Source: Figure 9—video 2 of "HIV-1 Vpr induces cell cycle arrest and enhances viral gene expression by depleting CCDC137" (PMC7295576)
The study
The authors look for host proteins targeted by Vpr and test how they relate to the cell cycle and HIV-1 gene expression. One candidate is CCDC137, a host nuclear protein found mainly in the nucleolus.

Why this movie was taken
To follow viral reporter expression in live primary human macrophages (donor #4) when CCDC137 is targeted without Vpr. Cells were infected with a minimal HIV-1 genome that lacks functional Vpr and carries GFP in place of Nef, driven by the viral LTR, plus a U6-driven shRNA. Upper row: control virus, shRNA against luciferase (V1/shLuc). Lower row: virus with shRNA against CCDC137 (V1/shCCDC137). Left: transmitted light (phase contrast in the caption, DIC in the methods); centre: GFP (green), reporting HIV-1 gene expression in infected cells; right: overlay. Imaging began 20 h after infection, one image every 30 min for 38 h. No clock or scale bar is visible; the file's roughly 88 distinct frames do not exactly match this timing.

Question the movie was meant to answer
Does targeting CCDC137 affect HIV-1 reporter expression in infected macrophages over time, and if so, how?

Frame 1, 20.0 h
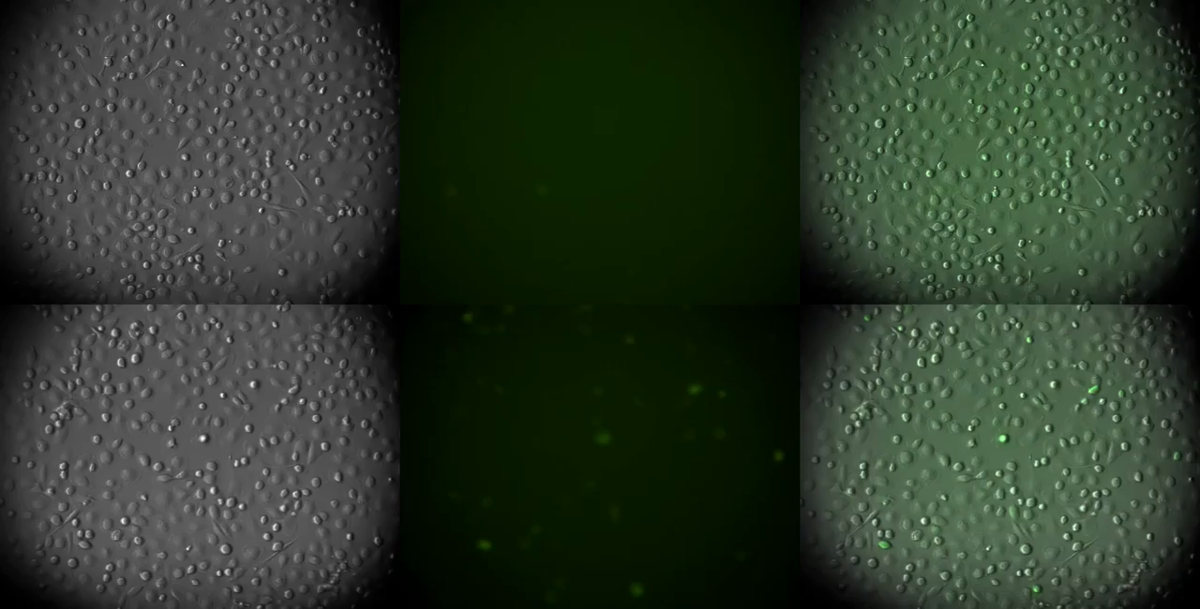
These are primary human macrophages, long-lived cells that generally do not divide, so the virus has to work in an interphase nucleus. From other work, HIV-1 enters, reverse-transcribes its RNA, imports the DNA into the nucleus and integrates it. Host RNA polymerase II then transcribes from the LTR, and viral Tat boosts elongation in a positive feedback loop. Here GFP replaces Nef, so its brightness reports LTR-driven expression, with a lag for protein synthesis and maturation. The same genome carries the shRNA, so each infected cell must first make hairpin RNA and then lose existing CCDC137 protein before any effect can appear. Without functional Vpr, the experiment asks whether removing this nucleolar protein alone changes viral output.

At 20 h both cultures are dense, with mostly rounded and some elongated, spread cells, and neither looks depleted. Expression is just emerging: the shLuc macrophages show only a couple of barely detectable GFP-positive cells, while the shCCDC137 culture already has a scattered minority, a few distinctly brighter. Higher background in the control field could hide weak cells. The early lead may reflect CCDC137 loss, but unequal viral dose or well-to-well variation could also produce it; one time point cannot separate these.

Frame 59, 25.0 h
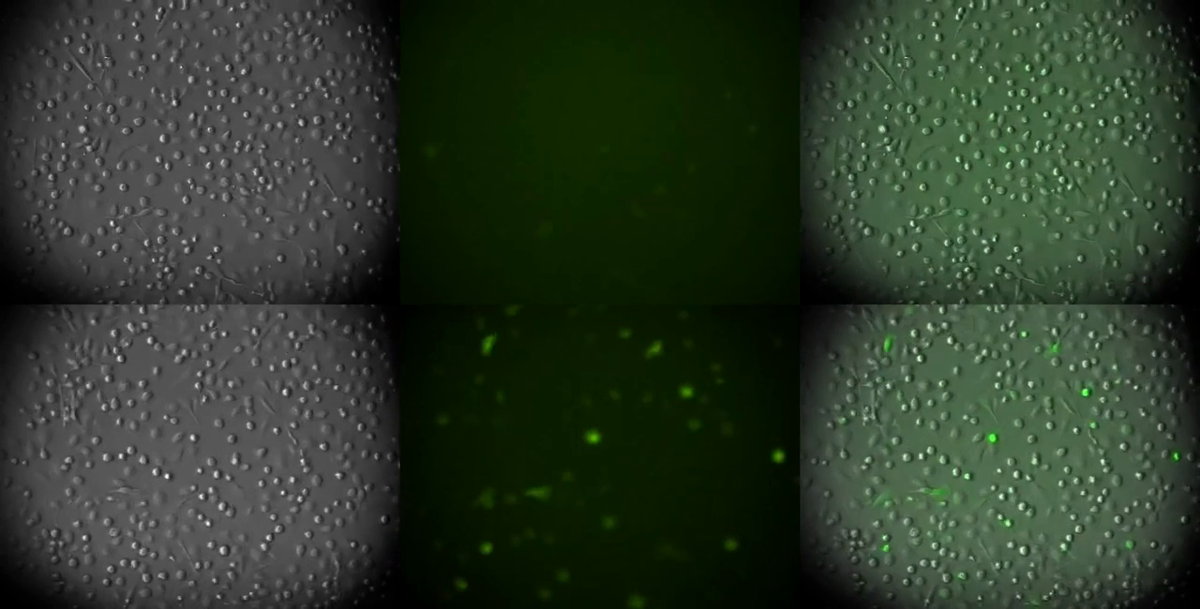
Macrophages carrying shCCDC137 are making GFP faster than they lose it. Cells already positive at 20 h brighten progressively over these five hours, and previously undetectable neighbours, including several spread or elongated cells, cross the detection threshold, most clearly after about 22.5 h. In the shLuc culture only a few more faint cells emerge, so the gap widens.

GFP is long-lived, so a steady climb shows continuing LTR-driven production but does not prove that transcription is accelerating. The staggered onset probably reflects differences in when each provirus became active, its integration site and how far Tat feedback has built up. New positives are unlikely to come from division, since these cells rarely divide and no mitoses are evident.

The widening difference fits CCDC137 normally restraining viral expression, but a higher effective viral dose could also give this head start, and knockdown itself is not visible here. Both cultures remain dense, with no obvious cell loss.

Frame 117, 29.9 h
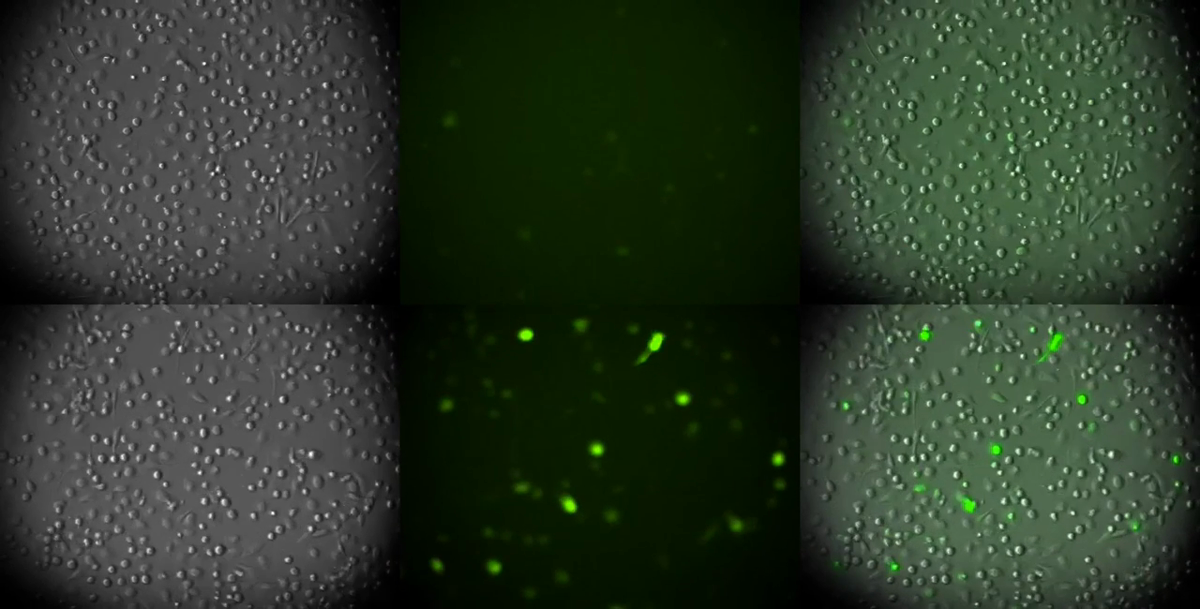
Macrophages carrying shCCDC137 are now adding GFP mainly by raising output per cell. Most of the bright cells can be followed from 25 h and become steadily brighter, so the culture's summed signal rises about 2.5-fold while positive cells increase only from about 36 to 44. This fits continued LTR-driven expression, probably with Tat feedback well established in the leading cells. Their neighbours stay dim, so output remains very uneven from cell to cell.

Shape adds to the signal in some cells. Two spread cells compact as they brighten, and rounding concentrates GFP into a thicker body. Yet a cell that stays round and in place nearly doubles its total GFP, so shape cannot explain the whole rise. Another bright cell stretches into a spindle by about 28 h, then gathers its body at one end with a trailing process, showing an active cytoskeleton despite high viral expression.

Many GFP-negative macrophages round up too, in both cultures, so this shape change does not depend on CCDC137 or on high expression. The shLuc cells gain only slight signal, from about three to six faint positives, even as their background falls. Unequal viral dose remains possible. Neither culture shows obvious loss.

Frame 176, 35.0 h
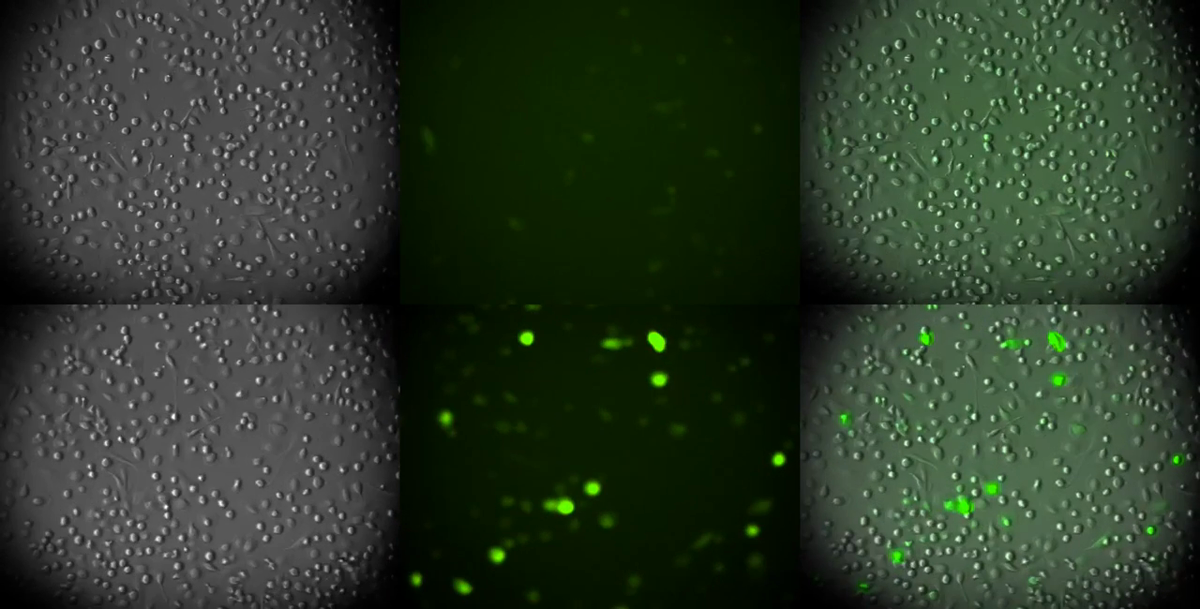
Macrophages carrying shCCDC137 keep accumulating GFP while staying motile, so high viral expression has not yet disabled them. The spindle-shaped cell pulls in its trailing process by about 31 h, rounds into a very bright body, then lengthens again by 35 h. This retraction and re-extension probably reflects actomyosin contraction and renewed adhesion. Another bright cell holds its place until about 34 h, then moves up beside it, while a central cell travels toward the lower bright cell. These approaches could be chance or attraction.

Brightening is clearest in intermediate cells. One near the left edge roughly triples its total GFP while staying compact, so it must be making more protein rather than only concentrating it. The brightest cells now reach display saturation, so their continuing production is underestimated. Few new positives appear, and many neighbours remain dim.

The shLuc macrophages also gain, from about 6 to 14 faint positives, so the same provirus is switching on there, but later and far more weakly. Their most visible cell elongates and dims at its peak while its total GFP holds steady, as expected if spreading thins the same GFP. Both cultures remain dense. The contrast persists, but viral dose is still unresolved.

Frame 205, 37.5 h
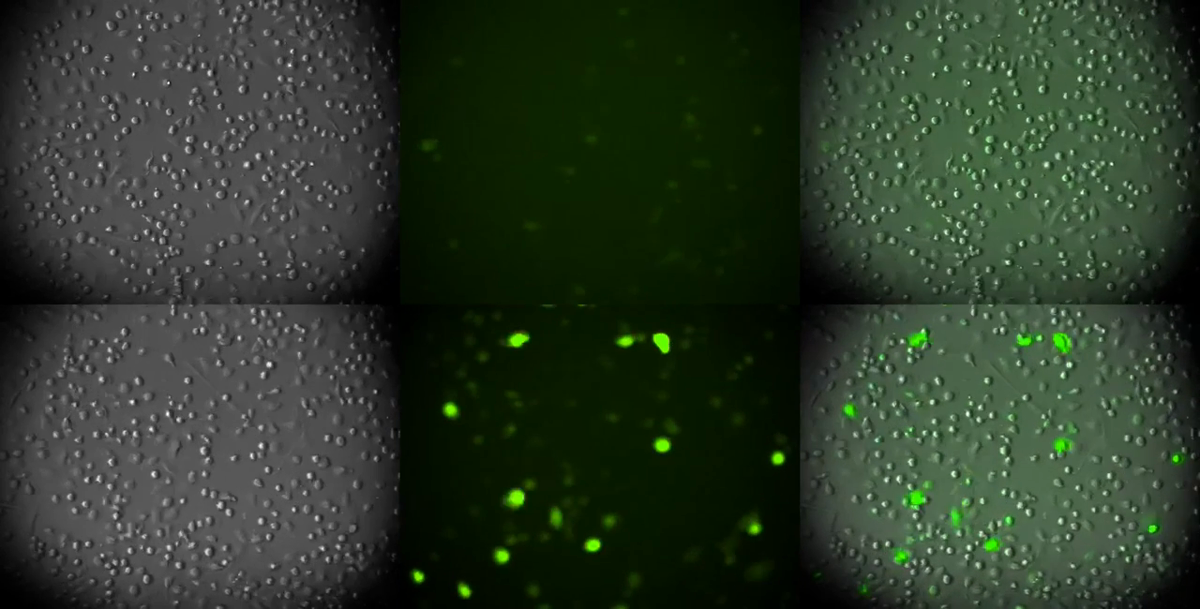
Macrophages carrying shCCDC137 still add GFP, though this interval is most striking for movement and reshaping. The lower bright cell and its dimmer neighbour overlap into one body by about 36.6 h, then separate by 37.5 h, with the dimmer, elongated cell now on the other side. Two cells before and after, still unequal in GFP, argue for crawling past each other rather than fusion or division.

The earlier approaches also dissolve, which weakens the idea of attraction. The central cell and the one beside the former spindle each shift abruptly within one interval while staying round. They may be loosely attached and drifting, since no leading extension is visible.

The intermediate cell near the left edge gains about half as much total GFP again. Compaction alone cannot raise a cell's total, so new synthesis leads here. The elongated cell beside the former spindle also brightens as it compacts, where concentration probably contributes.

In the shLuc culture, the cell that elongated and faded gathers up and recovers its earlier total, supporting the shape explanation. A few more faint cells appear, about 19 against 14 at 35 h, but each remains dim.

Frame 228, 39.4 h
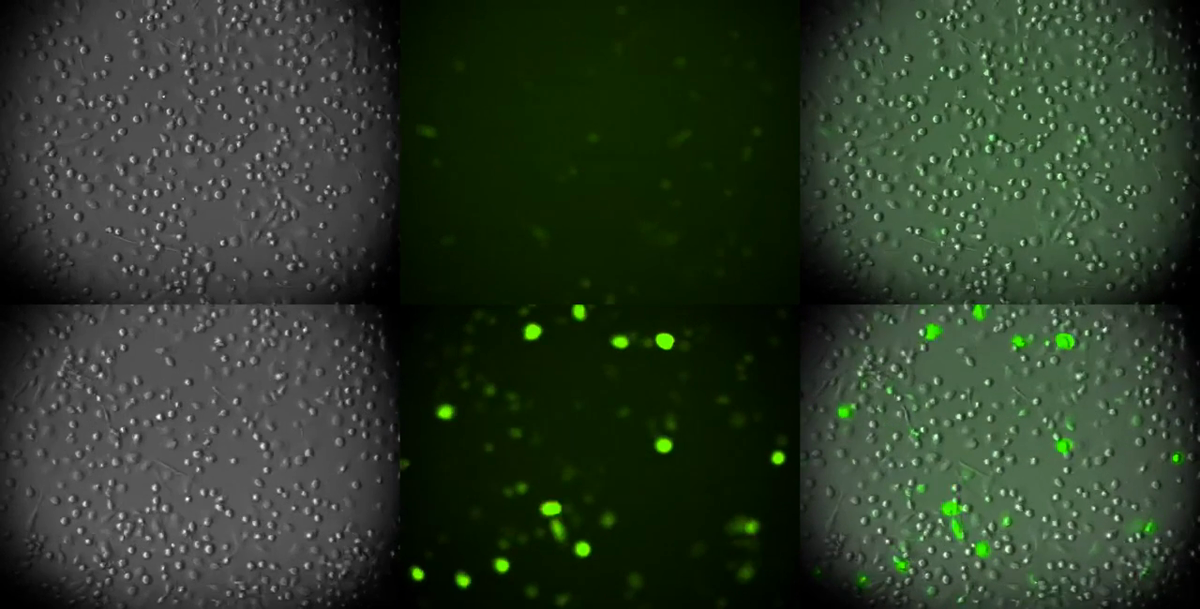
Macrophages carrying shCCDC137 keep making GFP while they crawl and reshape. The summed signal rises by roughly 15%. One bright cell crossing the upper edge from about 38.1 h and another briefly at the left edge contribute, and those additions reflect migration. But a compact cell near the left edge that stays in view also gains about 15%, so output per cell is still climbing, more slowly than before.

The lower bright cell moves back to the dimmer, elongated cell it passed earlier. They touch by 38.5 h, part slightly by 39.1 h and meet again, still two cells with unequal GFP. This further argues against fusion, while the repeated contact leaves local attraction or adhesion possible. Meanwhile, the former spindle rounds up. Near the right edge a broad, dim cell lies against a compact brighter one, so the broadening there is probably overlap rather than one cell spreading.

Images are evenly spaced at 30 min, so the abrupt shifts are real displacements completed within half an hour, consistent with weak adhesion or fast crawling.

The shLuc macrophages stay weakly positive, with a slow gain; their most visible cell elongates again.

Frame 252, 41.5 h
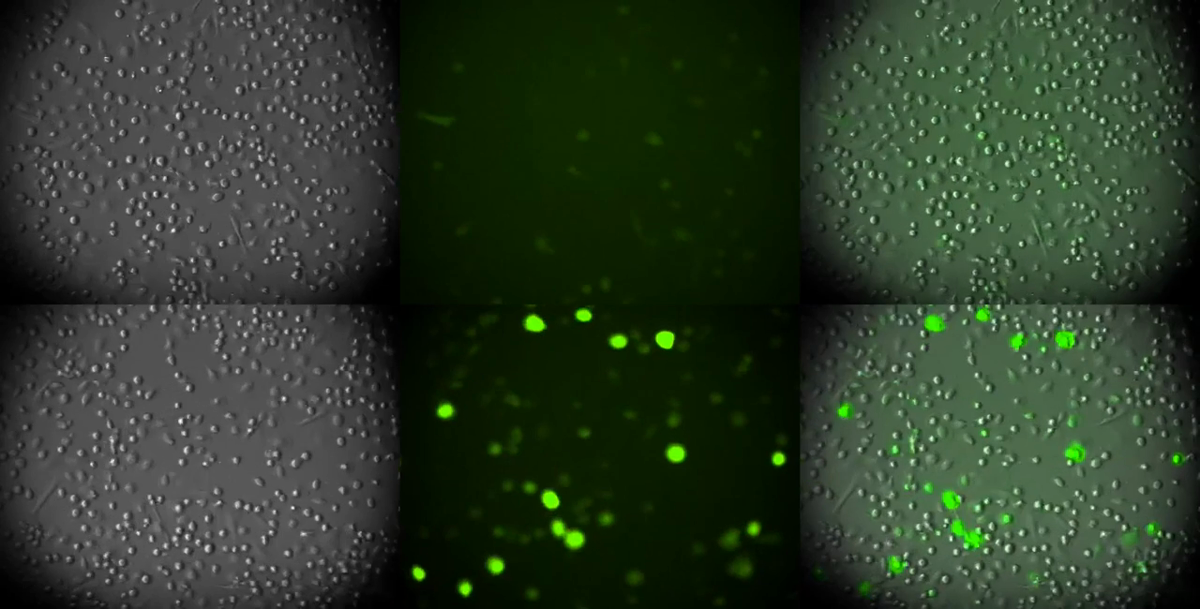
Macrophages carrying shCCDC137 continue to gain GFP while crawling and changing partners. The lower bright cell parts from its dimmer, elongated neighbour by 40.1 h. That neighbour shortens and brightens, and its total GFP by 40.5 h is about a quarter above that at 39 h, so it is both concentrating protein and making more. Dim cells that hold their place brighten as well. A slight rise in background in both fields accounts for only a small part of this.

A third bright cell moves up to touch the neighbour by about 41 h. All three remain distinct, so these look like transient contacts, not fusion into a multinucleated cell.

A bright cell crosses into the left edge at 40.5 h and is gone by 41.5 h, migration rather than a provirus switching on and off. An upper cell draws out a short point by 41.1 h and rounds up again. Near the right edge, a compact brighter cell now separates from dimmer neighbours, confirming that they overlapped.

In the shLuc culture, a few more faint cells are detectable. The most visible one compacts, then thins into a spindle, still far dimmer. Neither culture shows obvious loss.

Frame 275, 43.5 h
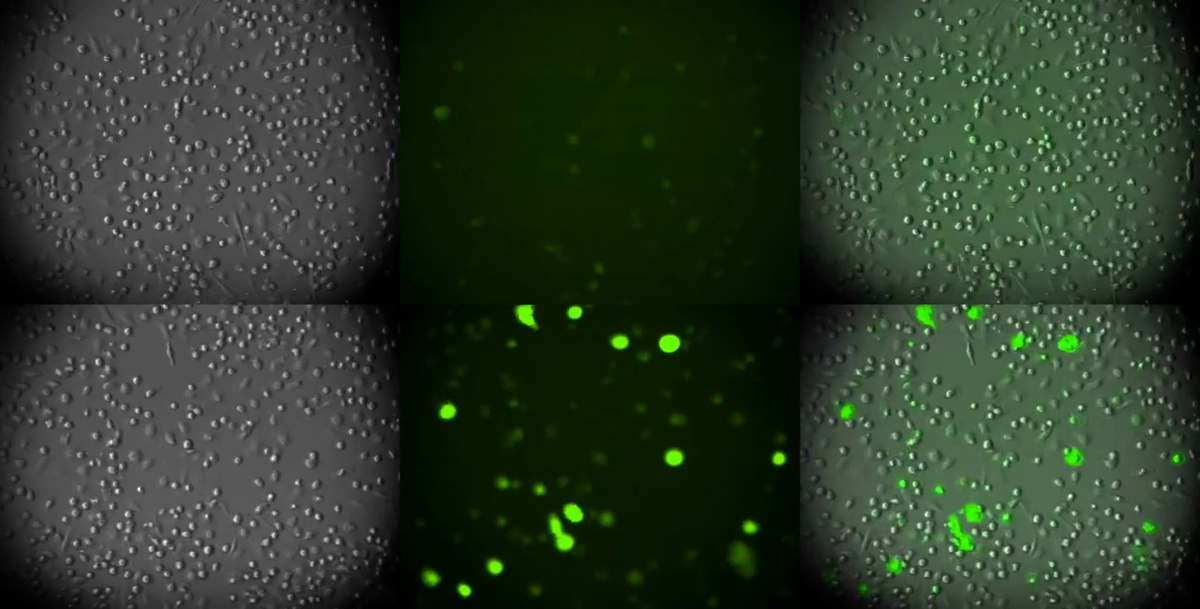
Macrophages carrying shCCDC137 keep their high GFP load while crawling and changing shape, with no clear wave of newly expressing cells. A bright cell at the upper edge becomes wedge-shaped from about 42.4 h and is partly out of the field by 43.5 h, trailing a point behind it. This fits polarized migration, probably with actin pushing the front and myosin pulling in the rear.

In the lower cluster, the two lower cells stay in contact as the dimmer one lengthens again. The third presses against them by 42.4 h, stretches sideways toward a dim neighbour at 43.1 h, then rounds up beside them again. Their separate outlines still argue against fusion. A GFP-negative spindle also appears in transmitted light, so such shape change does not require high viral expression.

The shLuc spindle thins and fades, then rounds up and becomes clearer at 43.5 h, again consistent with concentrating existing GFP. Control expression remains low, and neither culture shows obvious loss.

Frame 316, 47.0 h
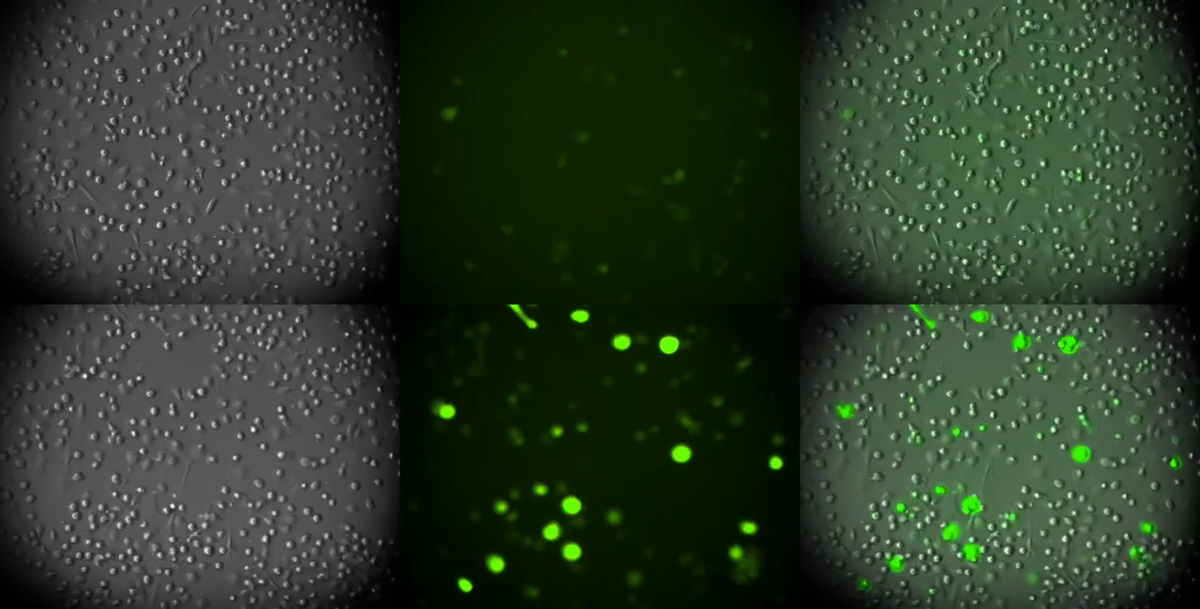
Macrophages carrying shCCDC137 remain motile, and some are still raising their viral output. In the lower cluster, the dim elongated cell shortens from about 44.6 h and brightens as it rounds. By 47 h its total GFP is well above the level it had when last measured alone at 40.5 h, so concentration cannot be the only cause. It merges in outline with its upper neighbour at 45.8 h, but three round cells stand apart by 47 h, again arguing against fusion. Near the right edge, a compact cell gains about a quarter more GFP without changing shape. The positive-cell number stays level, so the gain is in output per cell.

The wedge-shaped cell continues out across the upper edge, its visible rear narrowing to a thin tail with a small knob, probably a lingering rear attachment under tension. A small, moderately GFP-positive cell seems to enter there at 45.8 h and reach mid-field by 47 h, fast enough that drift is as plausible as crawling. Another leaves at the left edge.

The shLuc culture also gains slowly. Its most visible cell stretches into a faint spindle by 46.4 h, then compacts and becomes clearer. Neither culture shows obvious loss.

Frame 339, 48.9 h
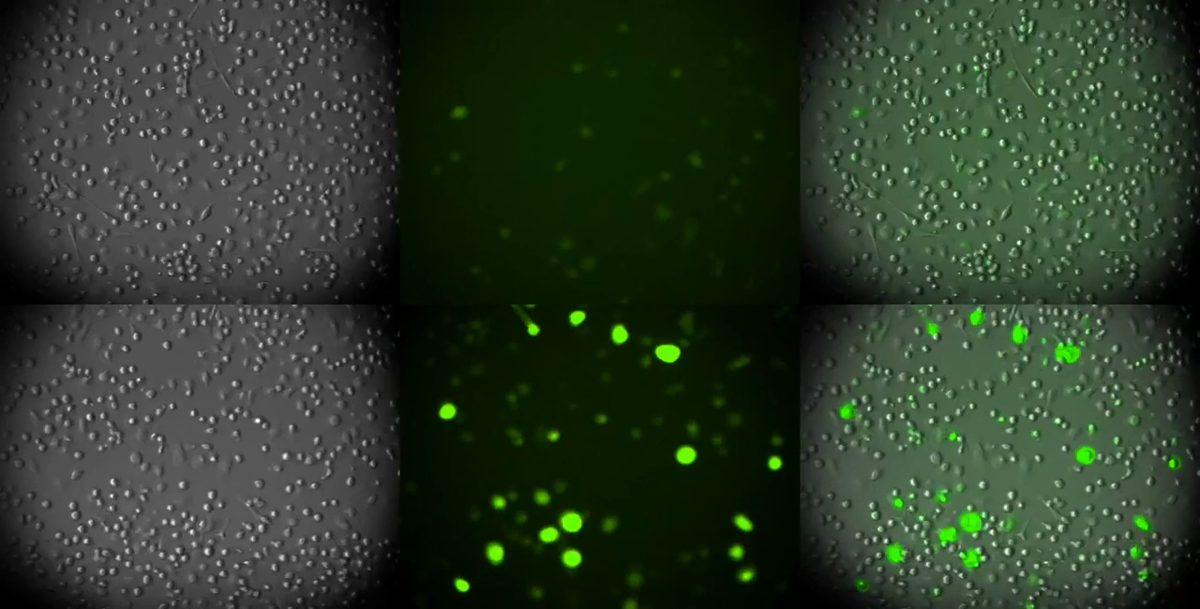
Macrophages carrying shCCDC137 keep their high GFP load, and contraction accounts for the clearest local gain. Near the lower right edge, a broad, diffuse cell gathers into a compact, brighter body by 48.2 h and stays that way. This probably concentrates existing GFP, although refocusing as the cell rounds could contribute.

The tail left by the cell crossing the upper edge has not followed its body. Its knob stays almost in place and becomes rounder while the connecting shaft dims, supporting a persistent rear attachment whose shaft is losing cytoplasm.

In the lower cluster, the upper bright cell stretches sideways toward a dimmer neighbour at 47.6–48.2 h, then rounds up and moves back to meet the cell below by 48.9 h, still with a separate outline. The largest bright cell near the upper edge moves inward and broadens without obvious dimming, though saturation could hide dilution.

The most visible shLuc cell stretches, then compacts again. Control expression stays low, and neither culture shows obvious loss.

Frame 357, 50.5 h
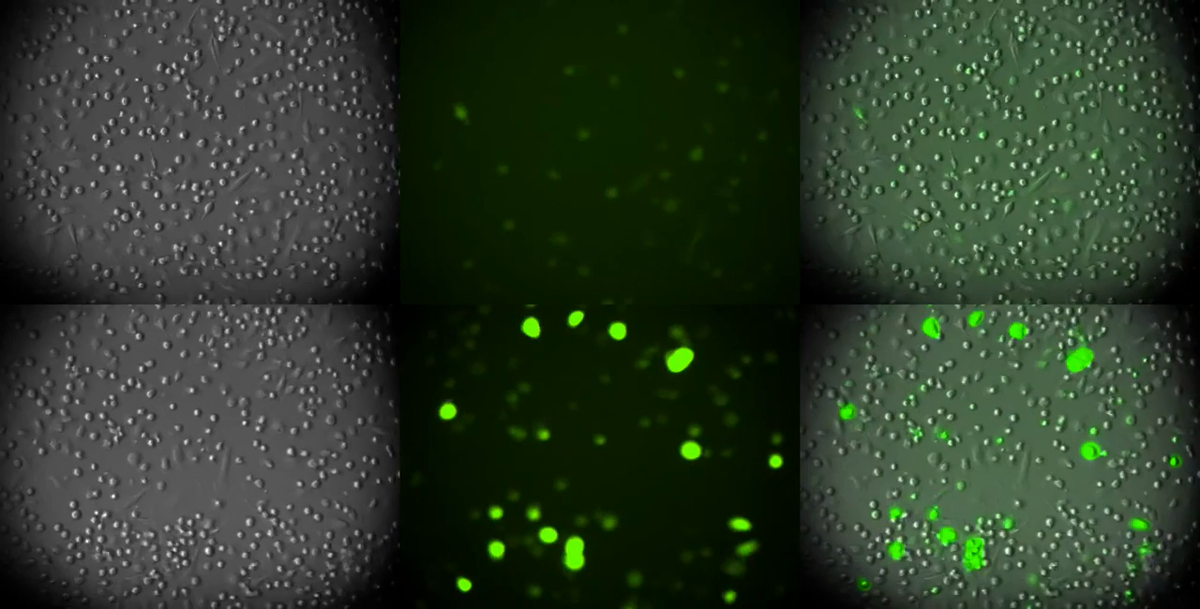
Macrophages carrying shCCDC137 keep their high GFP load and are still remodelling adhesion and shape. The cell that left across the upper edge returns. Its knob and dim shaft persist through 50.2 h, then by 50.5 h a large, bright, rounded body sits at the knob's position and the shaft is gone. The knob was therefore probably a firm attachment still joined to the cell, and actomyosin contraction drew the body back to it.

In the lower cluster, two bright cells press together from 49.4 h with a waist between them. By 50 h about ten small round cells lie within their joint outline in transmitted light, so this body may be two infected cells with others gathered on them, a cluster of infected cells, or a fused cell. The largest upper body does the opposite: its area grows by more than half and its outline in transmitted light becomes faint, as expected if it flattens or lifts out of focus. Spreading exposes GFP that saturation had hidden.

Near the lower right edge, the recently compacted cell appears to stay compact and move outward while its neighbour spreads and dims, though a diffuse patch between them leaves identities open.

The shLuc cells stay dim. Neither culture shows obvious loss.

